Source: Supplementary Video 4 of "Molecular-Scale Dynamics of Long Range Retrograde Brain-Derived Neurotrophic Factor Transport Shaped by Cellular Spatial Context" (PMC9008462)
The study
The authors grow embryonic (E14) rat dorsal root ganglion sensory neurons in microfluidic devices that separate axon endings from cell bodies. They add BDNF coupled to quantum dots (BDNF-QD655, 250 pM, 10 min) to the axon endings only, then track single dots in live neurons at 37°C in different parts of the cell.

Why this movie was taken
It is the example from inside a cell body, according to the text; the cell outline is not shown or labelled. It was probably filmed 90–120 min after BDNF-QD addition. Grey/white is quantum dot fluorescence in one fixed z plane (widefield, 63x). Coloured marks and lines are computed positions and tracks; the colour bar "Sequence" 1–4 (red, green, cyan, purple) numbers track pieces, but whether these belong to one dot is not stated. The final grey image may be a projection over time rather than a single raw frame. Axes are in µm (field about 7 by 14 µm). The printed clock runs from 1.6 to 59.4 s, about 0.06 s per frame.

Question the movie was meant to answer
How do BDNF quantum dots behave over time inside the cell body?

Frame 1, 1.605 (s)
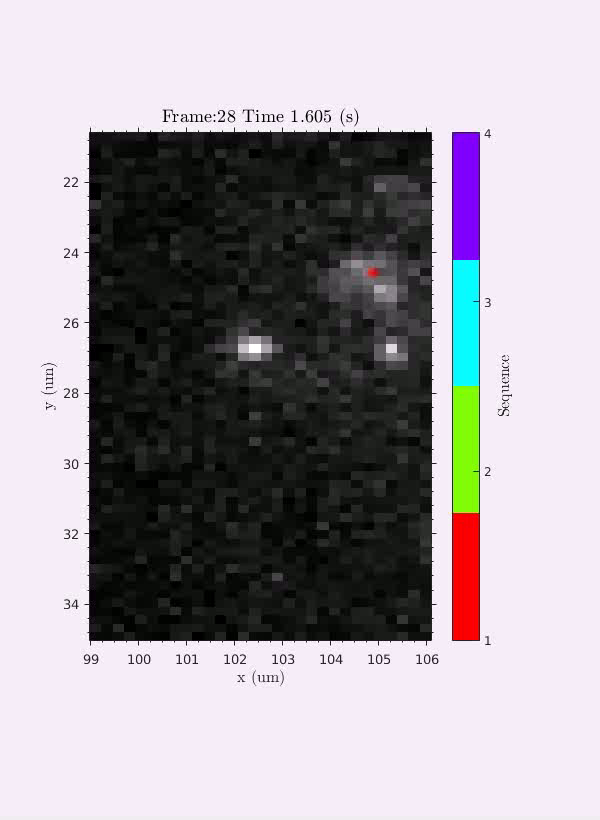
These sensory neurons carry a survival signal from their axon endings to the cell body, and the movie looks at the receiving end of that route. BDNF binds TrkB and p75NTR at the axon terminal and is internalised with its receptors. From work on neurotrophin transport, dynein then hauls the resulting signalling endosomes along axonal microtubules to the soma, where they can keep signalling, be sorted for recycling or be degraded in lysosomes. Because BDNF-QD was given only to the axon endings, dots in the soma have most likely made that journey, probably inside endosomes, although no membrane or organelle is labelled here. The question is what the cargo does on arrival: continue in directed runs, wander, or stay tethered or confined.

At this moment the cell body already holds several BDNF-QD carriers. Two compact spots lie about 3 µm apart, while the tracked dot sits about 2 µm from the nearer one, in a broader, dimmer patch. That patch could be cargo slightly out of focus or several carriers packed together. Brightness alone cannot count BDNF molecules, since quantum dots blink. Only one position of the first track piece is marked, so its mode of movement cannot yet be judged.

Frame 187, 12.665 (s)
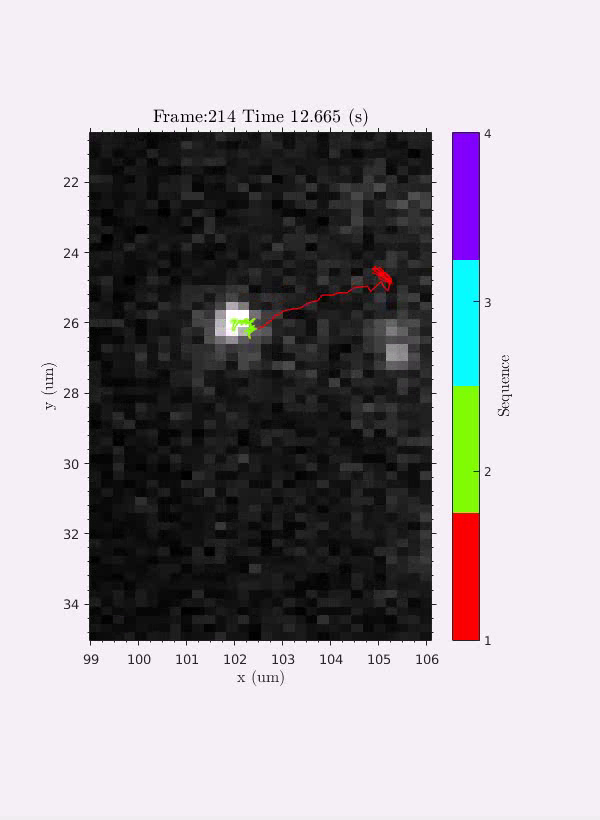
The tracked BDNF carrier switches from local jitter to a directed run, then is held beside another carrier. It jiggles within about half a micrometre until 2.8 s, then covers nearly 3 µm along a gently bent path in about 1.4 s, roughly 1.9 µm/s. That speed and persistence fit motor-driven travel along a microtubule; quantum dot-loaded endosomes in sensory axons averaged 1.9 µm/s in other work (PMC4674899). Dynein or kinesin could be pulling, since microtubule polarity is not visible. The broad patch moves with it and sharpens, so that signal was moving cargo coming into focus.

By about 4.3 s the runner is next to the compact neighbour, which itself shifts about 0.6 µm in the next half second. The two then sit side by side, still separable, 0.5–0.7 µm apart until about 10 s, so they have not fused in that time. Their spots then close up into a rounder signal. The second track piece follows this joint signal, so its slow drift of about 0.4 µm probably reflects one carrier sliding toward the other. Docking or a microtubule crossing could hold them. The third carrier stays nearly in place, probably tethered.

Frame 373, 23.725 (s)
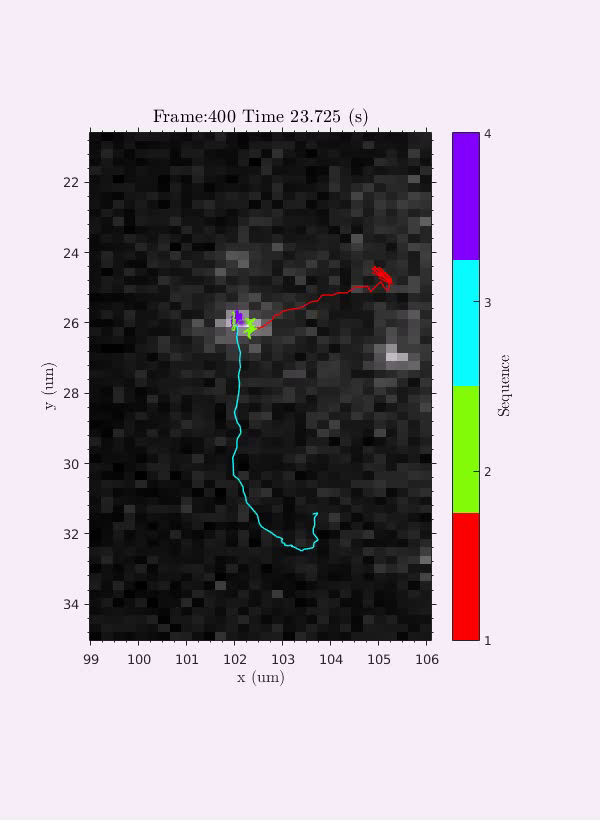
The paired BDNF carriers come apart at about 13.9 s, and one leaves on a long directed run while the other stays behind. The runner covers about 6 µm in 2 s, roughly 3 µm/s. That strongly favours a microtubule motor and lies within the 0.25–5 µm/s reported for endosomes in sensory axons (PMC4674899). It slows to about 0.7 µm/s from 16.0 to 17.1 s, then turns back and runs again at about 2 µm/s. The bend and final hook, over 8 µm along the route, suggest a curved microtubule or a switch to another one.

The runner dims over about 0.7 s during this last stretch and is gone by 18.2 s, so it was probably carried out of the focal plane while still moving, though blinking could contribute. The split, from two spots about 0.4–0.5 µm apart just beforehand, argues against fusion and favours docking or close passing. Which partner left is not certain, but the runner is as compact as the sharper of the two, and the one left behind is broader and dimmer. It stays within about half a micrometre until 23.7 s, and the third carrier also stays put, both probably tethered or confined.

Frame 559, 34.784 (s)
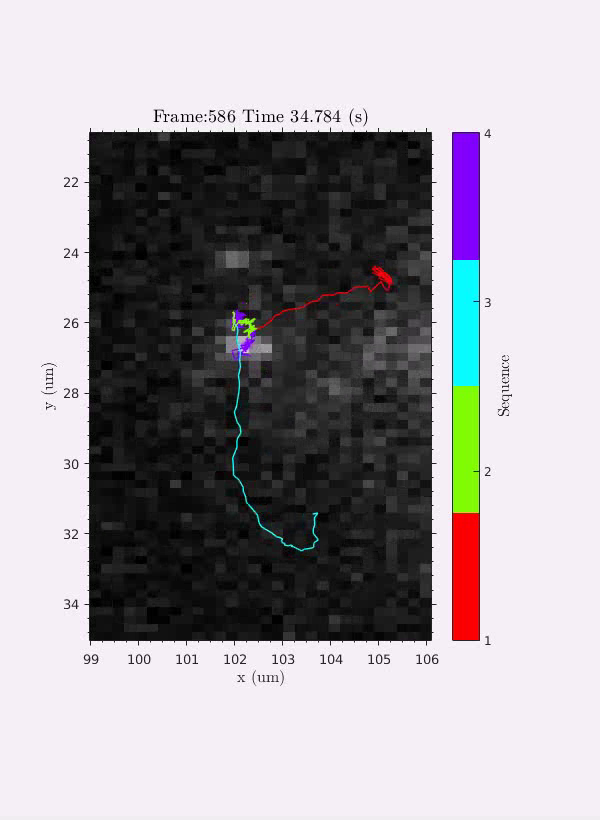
The BDNF carrier left behind stays confined for several more seconds, then darts forward and partly slides back. Until about 30.9 s it stays within about half a micrometre. Between 31.0 and 32.0 s, while its signal is dim, its track advances about 1.2 µm along the earlier runner's direction, then creeps back about 0.75 µm by 34.4 s. It brightens again beside the runner's old path and has started forward once more by 34.8 s. A quick advance and slow return fit a short motor pull against a tether or an opposing motor. The carrier is faint during the first advance, so a second dot replacing it remains possible.

The third carrier is not permanently held: it shifts about 0.2 µm by 31 s, loses its compact spot at about 32.5 s, briefly regains it near 33.8 s, then becomes a dim, broad patch, probably because it moved out of focus. A whole-cell focus shift is less likely, since the tracked carrier sharpens by 34.8 s. A faint spot nearby comes and goes in one place, perhaps another carrier blinking or moving in depth.

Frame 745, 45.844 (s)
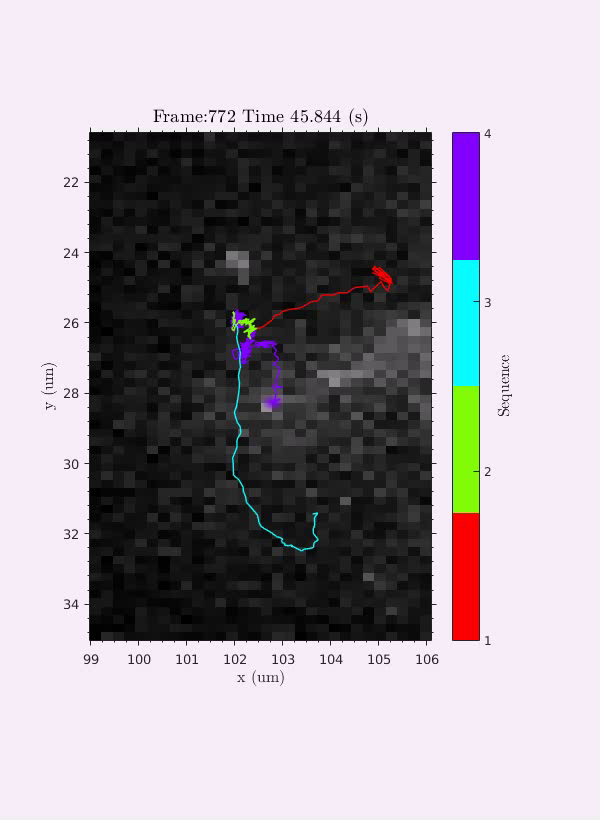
The BDNF carrier shuttles, sidesteps and then leaves on a directed run that is still under way at 45.8 s. It finishes an advance of about 0.75 µm by 35.4 s, slides back about 0.35 µm over 2 s, advances about 0.45 µm to 39.5 s and slides back again by 41.5 s. Each return is slow, about 0.2–0.3 µm/s, as expected if a motor repeatedly pulls against a tether or an opposing motor. Near 41–42 s it shifts nearly half a micrometre sideways and stays there for about 3 s. From about 44.8 s it runs nearly straight, covering about 1.6 µm in 1 s. That burst fits a motor taking over after loose tethering. No clear signal remains at the old site, so this looks like a departure rather than another split.

Its path runs beside the earlier runner's and in the same direction, perhaps along a neighbouring microtubule. The third carrier's diffuse patch looks band-like by 45.8 s, possibly several out-of-focus carriers or a tubular compartment. The spot just over 2 µm from the old resting site fades and reappears in nearly the same place, fitting a tethered carrier that blinks or shifts in depth.

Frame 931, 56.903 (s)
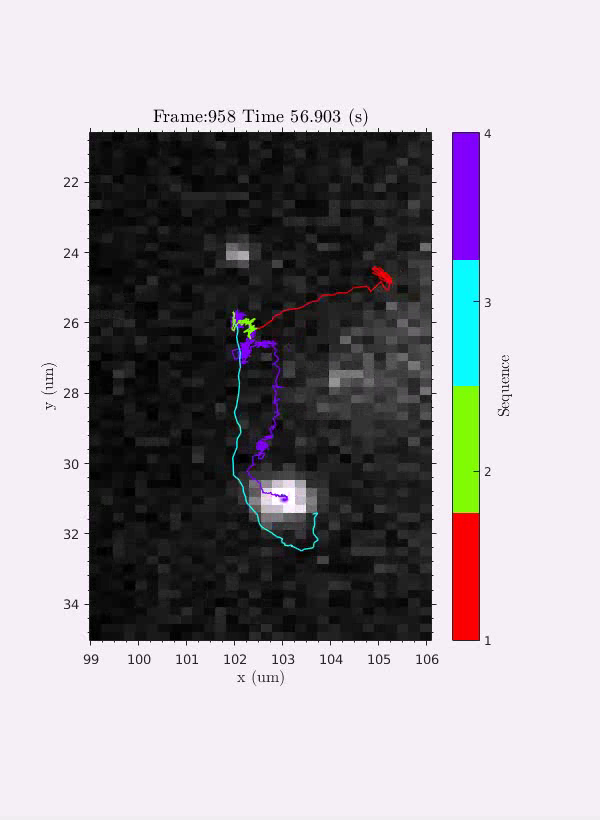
The BDNF carrier finishes its run, pauses, runs again and then settles into its tightest confinement so far. The run begun near 44.8 s continues without a break to about 47.5 s, slowing toward its end; it covers about 3.2 µm in all, averaging about 1.2 µm/s. The carrier jiggles and backs up about 0.4 µm until 49.5 s, then moves about 1 µm between 50.1 and 51.4 s, roughly 0.8 µm/s. It slides a further 0.4 µm or so by 53.2 s, then barely moves. Repeated onward runs fit a motor that disengages and rebinds, or a tether that yields.

Its path comes within about 0.3 µm of the earlier runner's and bends the same way, supporting similarly oriented microtubules. The signal roughly triples from 49.7 to 52.5 s. Brightening begins at the pausing site, about 2 µm from where the earlier runner was lost, so a meeting there with that runner is unlikely; movement into focus or more dots on this carrier starting to emit is likelier. Brighter dots are located more precisely, which may exaggerate the tight confinement.

The third carrier's band dissolves into a diffuse patch, and a compact spot shows near its end by 51 s. The band was therefore more probably several carriers than one tubular compartment.

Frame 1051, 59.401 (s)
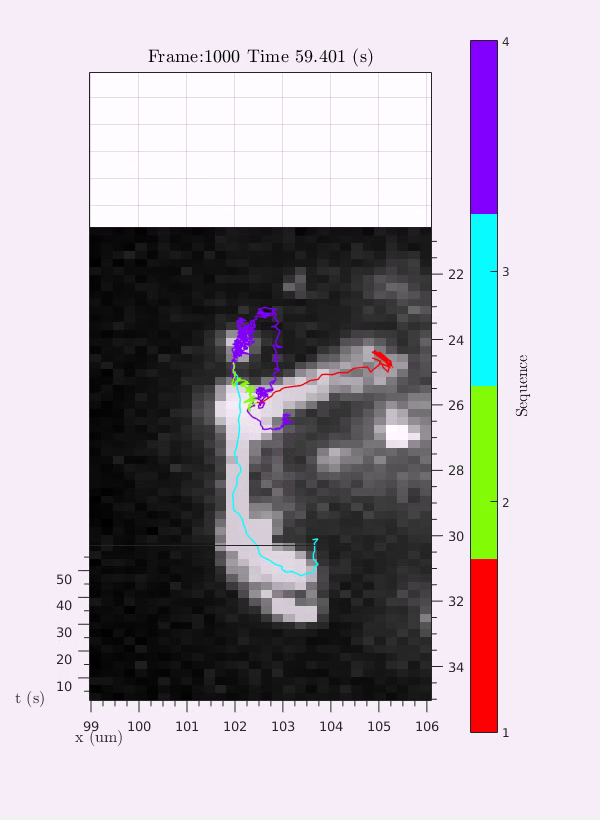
The BDNF carrier stays parked to the end, its position shifting by no more than about 0.2 µm. From about 58.3 s its spot spreads and its peak drops while its total signal holds steady, so it probably moved in depth rather than blinked.

The closing image then appears to keep the brightest signal seen at each place over the whole minute. Cargo enters by the first run and leaves along the earlier runner's hooked route, both bright, whereas the later, parallel run left little signal until the two routes converged. That later cargo was therefore dimmer or out of focus until its last pause. The third carrier and the spot beyond the old meeting site leave compact marks, as expected of cargo held in place.

Tilting the view to add time stretches the pauses into long columns, an effect of perspective, not travel. Motor-like runs are brief and confinement fills most of the minute, so BDNF cargo remains mobile after reaching the soma but is mostly held. Whether this reflects tethering, sorting or crowding remains open, as does whether the track pieces follow one dot.

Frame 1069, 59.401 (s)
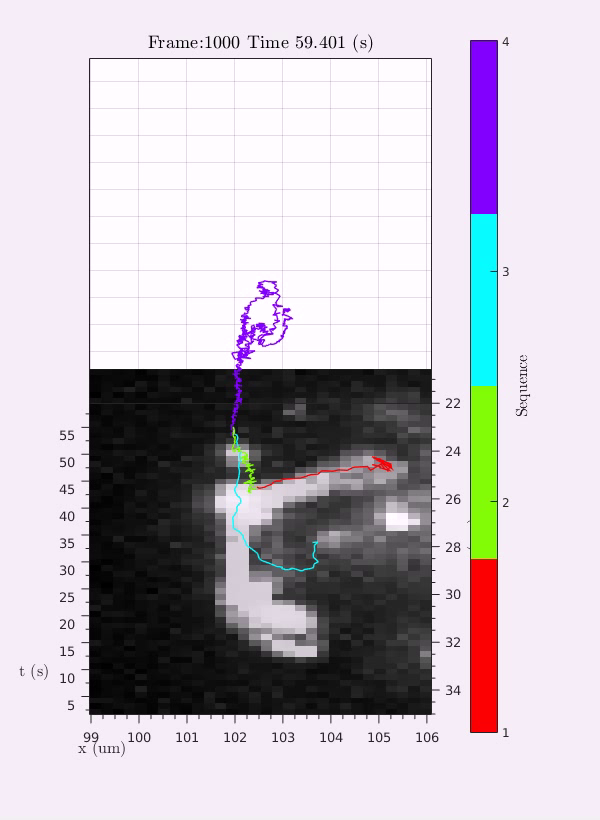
The neuron's BDNF cargo does nothing new here: the clock stays at 59.401 s and the pooled signal is unchanged, so the tracks are only being tilted to show time as height. Their lengthening is therefore not transport.

Spread out in time, the tracks show the second piece ending where two branches begin at nearly the same place. The third leaves along the long run, while the fourth starts as a narrow column, cargo held locally before its later hops. This matches the dim signal that stayed behind while the runner moved away. My last note left open whether all pieces follow one dot, but the third and fourth are better read as two carriers that parted, with the partner's identity at each handover still uncertain.

Known dynein and kinesin behaviour could explain brief runs separated by holding, but the tilted view adds no evidence for what tethers the cargo.

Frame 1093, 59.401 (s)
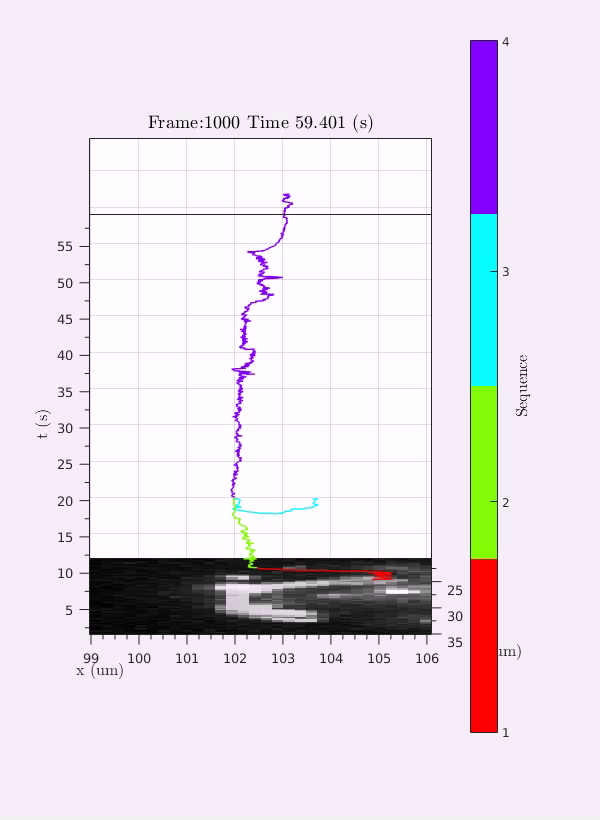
The neuron's BDNF cargo does nothing new: the clock is still 59.401 s, and the tracks are only being turned almost side-on to time. That view separates two behaviours more cleanly. The first and third pieces cross about 2.7 and 1.7 µm of the field's width as nearly flat lines, meaning fast transport, whereas the second and most of the fourth stand as narrow columns, meaning cargo held nearly in place.

During the second piece, the tracked position leans sideways by about 0.4 µm over several seconds, more than ten times slower than the runs. Two carriers lay side by side then, so the lean probably shows one of them creeping toward the other as much as a moving holding site. A weak motor pull or a yielding tether could do this. The fourth piece, beginning where that lean ends, then shows little net sideways movement for many seconds, so the cargo was probably held more firmly after the split.

The third piece's apparent dip backward in time comes from residual tilt.

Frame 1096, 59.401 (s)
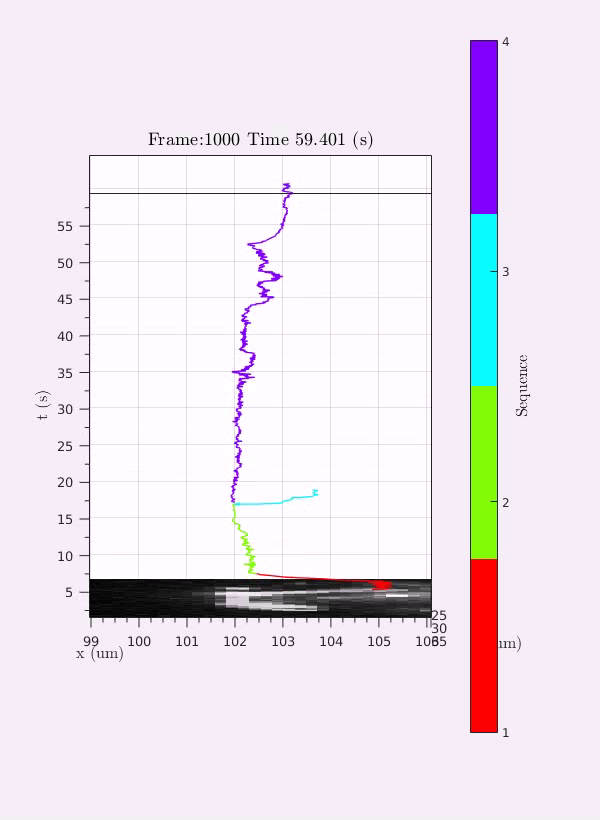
The neuron's BDNF cargo does nothing new: the clock remains at 59.401 s, and turning the tracks closer to side-on only separates time from position more cleanly. The third piece no longer dips backward, confirming that the dip was perspective.

Across the field, the runner first gains almost nothing for about 1.5 s, then swings across in a quick step, a slower stretch and a second quick step. Its final upright segment, lasting about 0.3–0.4 s, is not a stop: this view hides movement along the field, and the runner was doubling back at about 2 µm/s as its signal faded. A motor still carrying it out of focus therefore remains the likelier end.

During the pairing, the joint position first jitters in place until about 7 s, leans about 0.3 µm over roughly 4 s, then holds for about 2 s before the branches part. One partner creeping closer under a brief motor tug or a yielding tether, then firmer holding, could produce this, though neither is visible.

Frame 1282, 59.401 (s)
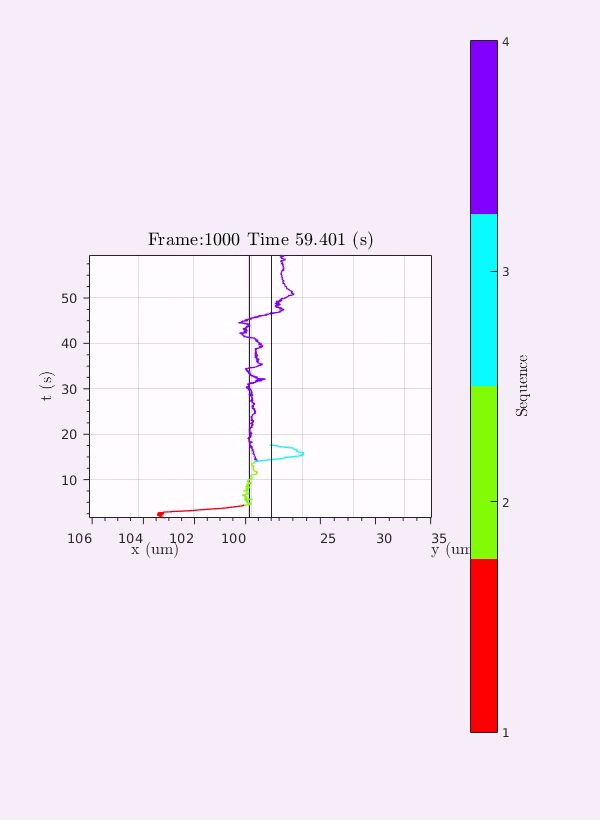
The neuron's BDNF cargo does nothing new: the clock is still 59.401 s. Turning the tracks about the time axis now shows travel along the field's long axis without the earlier tilt, and the held carrier (fourth piece) advances like a staircase. After about 17 s near its starting site, it jumps near 31 s, then makes larger moves near 45 and 51 s. Its net progress is about 5 µm in the runner's general direction, with backsteps of about 0.4–0.8 µm in between. Diffusion would rarely give such biased progress; motors repeatedly re-engaging on similarly oriented microtubules is likelier.

The steps are lopsided: advances take a second or less, while the returns between 32 and 42 s creep at roughly 0.3 µm/s. A freely snapping tether would return faster, as when tethered endosomes in sensory axons recoiled much faster than motors move (PMC4674899). An opposing motor or a drag-slowed tether therefore fits better. Vesicles carrying both motor types can reverse without extra regulators (PMC10662051).

The runner doubles back about 1 µm along this axis while moving on across it, so it did not simply retrace its path; a curved or second microtubule still fits. The near-flat end of its track means it was moving almost to the last.

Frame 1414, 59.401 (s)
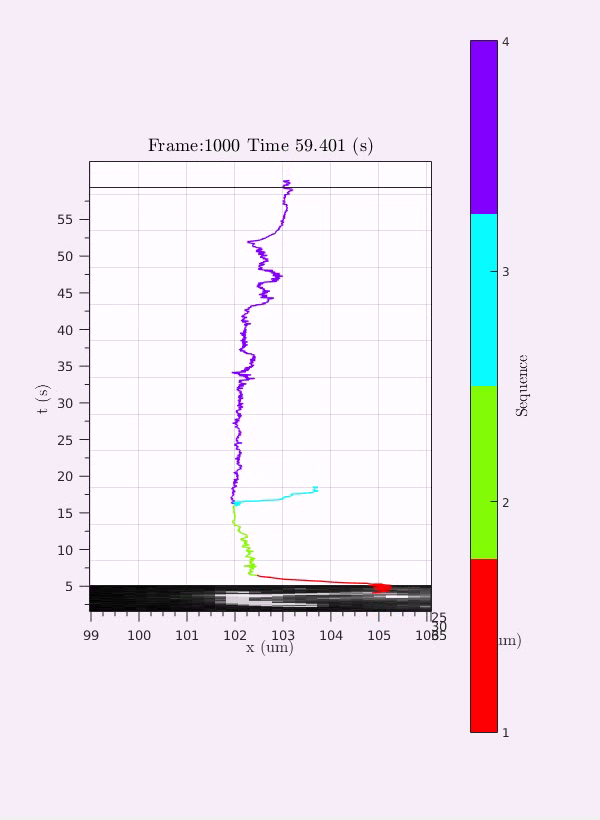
The neuron's BDNF cargo does nothing new: the clock is still 59.401 s and only the viewpoint turns. Comparing the two axes now shows that the held carrier's wandering has a preferred direction. From about 31 to 41 s it shuttles over roughly 1 µm along the field's long axis, in swings of about 0.4–1.2 µm, but stays within about 0.4 µm across it. This suggests loose holding along a microtubule, or in an elongated space, rather than in a round cage. Only near 41–42 s does it shift sideways, by nearly half a micrometre.

The earlier lean of about 0.4 µm during the pairing runs mainly across the field, in the same sense as the incoming run. A motor may have kept pulling one partner weakly in that direction until it lay against the other, although the fitted position also depends on how bright each partner was.

Near 51 s the carrier turns and slides about 0.7 µm across the field, slowing over 3–4 s before parking. A motor meeting growing resistance, or a relaxing tether, could explain this gradual stop.

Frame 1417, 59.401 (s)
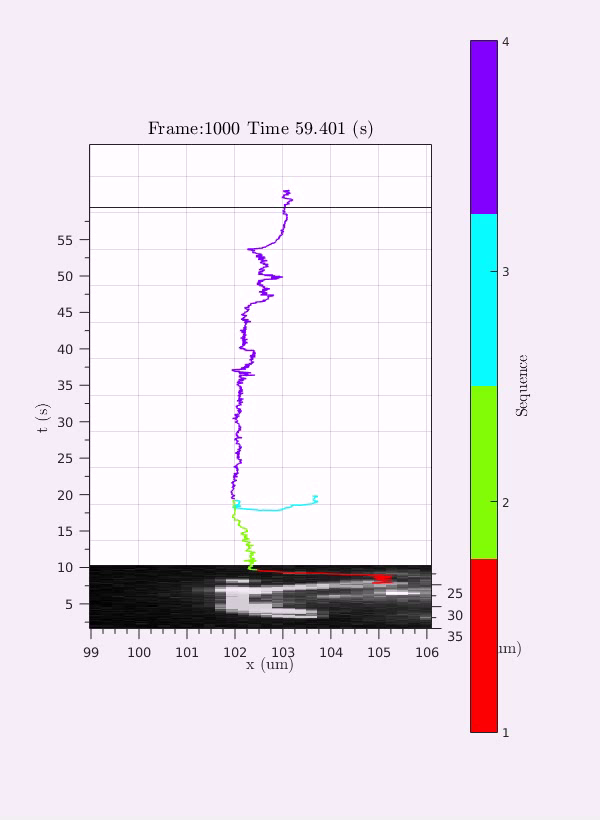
The neuron's BDNF cargo does nothing new: the clock is still 59.401 s and the viewpoint is tipping back from side-on, so the later apparent start times and the runner's renewed backward dip are perspective.

The partial tilt does show how the runner left. Its track begins as a small knot at the holding site, then moves along the field's long axis with only about 0.1–0.2 µm of sideways shift before swinging across. The pooled signal agrees, with a narrow bright stretch at the holding site leading into the sideways limb. The partner left behind later wandered mainly along that same axis, so microtubules near the holding site probably share this orientation. A single shared microtubule is not required: the partner had stepped sideways by about 0.6 µm before its own long run. Their different timing would then reflect when each carrier's motors engaged or its tether let go, although neither microtubules nor motors are labelled.

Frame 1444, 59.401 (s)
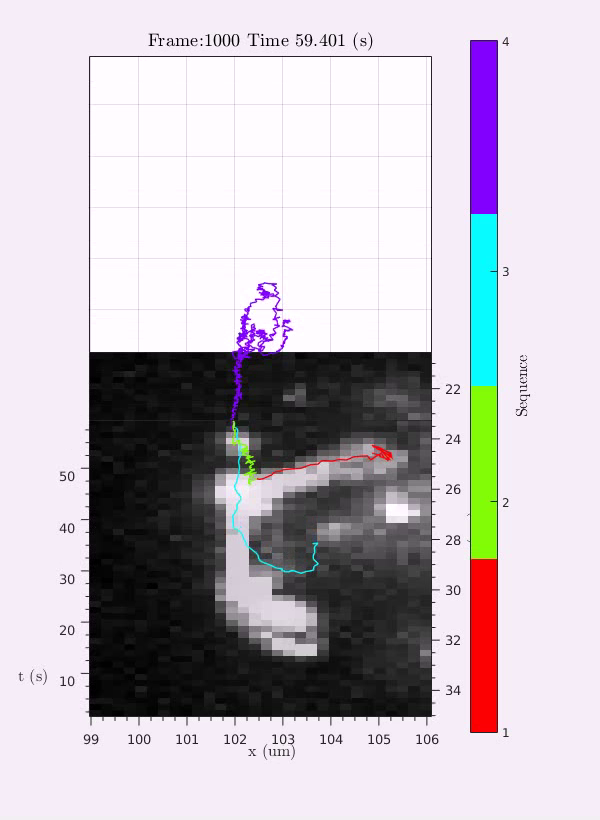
The neuron's BDNF cargo does nothing new: the clock is still 59.401 s. The tracks' shortening, and their offset from the pooled signal, come from the view tipping toward face-on.

The clearer pooled image adds a hint about depth. The incoming cargo's trail is dim and diffuse at its starting patch, then brightens steadily toward the meeting site. The cargo lingered at the start and ran afterwards, so longer dwell cannot explain this; it probably came into focus as it travelled, as its narrowing spot during the run also suggested. A microtubule slanting through the thick cell body would fit, making the in-plane speed of about 1.9 µm/s a minimum.

A short bright mark also lies beyond the meeting site, on the side opposite the runner's exit. It is not the neighbouring carrier's starting place, which lay on the exit side. It matches the spot that came and went there from about 21 s onward, probably cargo held in place.

